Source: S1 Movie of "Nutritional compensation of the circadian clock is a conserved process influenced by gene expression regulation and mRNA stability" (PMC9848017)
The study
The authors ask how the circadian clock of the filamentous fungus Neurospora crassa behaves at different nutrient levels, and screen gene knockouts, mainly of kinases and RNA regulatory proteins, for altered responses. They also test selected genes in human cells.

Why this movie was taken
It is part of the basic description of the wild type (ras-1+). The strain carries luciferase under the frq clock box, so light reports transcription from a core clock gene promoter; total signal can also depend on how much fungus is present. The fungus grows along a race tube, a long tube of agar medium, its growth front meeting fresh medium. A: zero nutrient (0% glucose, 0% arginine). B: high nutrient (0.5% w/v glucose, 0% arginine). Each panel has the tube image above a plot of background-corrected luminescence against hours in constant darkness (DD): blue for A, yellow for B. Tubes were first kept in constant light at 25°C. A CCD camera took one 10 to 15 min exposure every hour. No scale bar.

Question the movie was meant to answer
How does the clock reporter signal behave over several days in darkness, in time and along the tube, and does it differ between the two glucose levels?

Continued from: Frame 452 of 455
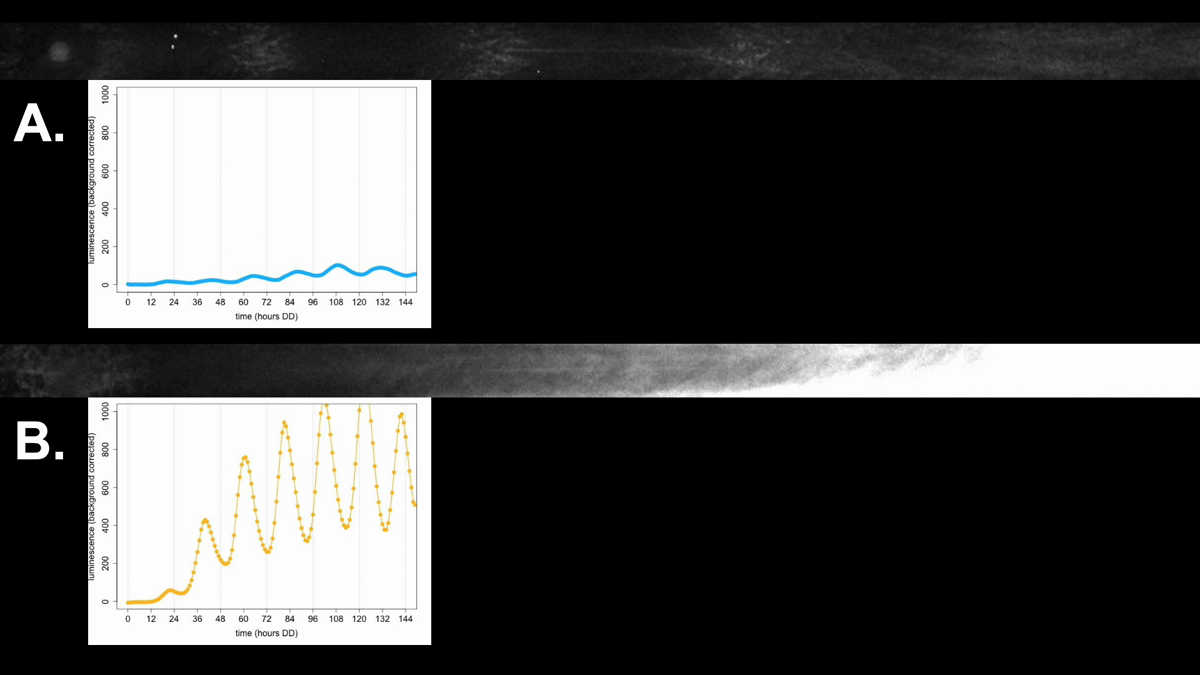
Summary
Each colony is a network of hyphae whose nuclei run the same feedback loop. The WCC drives the frq clock box, FRQ shuts the WCC down, and phosphorylation inactivates FRQ (known from other work). After transfer to darkness both inocula brightened slightly, dimmed to a minimum at about 9 hours, and from about 12 hours rose together with the young margins.

The fed colony peaked near 22, 40, 61, 81, 102, 123 and 142 hours, climbing from about 60 to over 1,000 before slipping slightly. The starved colony peaked near 21, 44, 65, 88, 109 and 131 hours, never much above 100. Starved and fed cycles averaged about 22 and 20 hours, so the colonies began together and ended nearly in antiphase.

Hyphal tips extended at both levels, and starved tips, slow at first, overtook fed ones. Mycelium brightened and dimmed in place at both levels, so growth did not create the rhythm, although it probably raised successive peaks. Glucose mainly increased light, probably through denser mycelium, more luciferase per hypha, or both.

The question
The reporter cycles for more than six days at both glucose levels (plots, frames 167, 264 and 452), so a self-sustained rhythm is clearly answered. In space, fed mycelium oscillates where it stands and nearly in unison: wherever the light is not clipped, sites share troughs within an hour or two near 72, 93, 114 and 134 hours. Starved mycelium also cycles in place, but its sites differ by up to about 7 hours. In the same paper's Δset-2 movie, a fed colony that keeps growing gives a climbing trace with only weak ripples and a bright band that moves with the front, which shows what growth without a strong rhythm looks like.

Whether the clock itself differs is only partly answered. Starved light is about tenfold weaker or more, but biomass was not measured, so clock-box activity per hypha is unknown. The longer starved period also appears at fixed sites (roughly 21 to 24 hours, against 20 to 21 in the fed tube), so growth distorting the summed light does not explain all of it, but it comes from one tube each. In other work, FRQ rhythms in glucose-starved liquid cultures showed no noticeable period change (PMC9831608), whereas a reporter assay in a ras-1bd strain found a significant period difference between 0% and 0.5% glucose (PMC7746235).

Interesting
1. Starved mycelium keeps fixed brighter patches, three of them feathery (frame 452). Tips passed them and a fourth band at about 35, 58, 78 and 98 hours, close to the starved troughs. The clock may gate branching or conidiation, a surprise because strong conidial banding usually needs a background such as ras-1bd (PMC7746235). Confidence is moderate; image them in red safe-light, count conidia and repeat in a frq null.

2. Those patches lead in phase: two peak near 127 hours, against 134 or later between them, while fed sites turn nearly together. Starved hyphae may set phase by when they were laid down and couple poorly through sparse connections. Confidence is high for the phase mosaic and low for the cause; cut and rejoin mycelium between patches, and normalise to a constitutive luciferase.

3. Starved tips outran fed ones by about a quarter to a third after 54 hours despite far weaker light. Hyphae may forage, spending reserves on extension rather than branching. In the Δset-2 movie the starved front is instead much slower than the fed one, so this is not a fixed effect of the medium. Confidence is high for extension and low for mechanism; measure branch density, nuclei and dry mass per length, including arrhythmic strains.

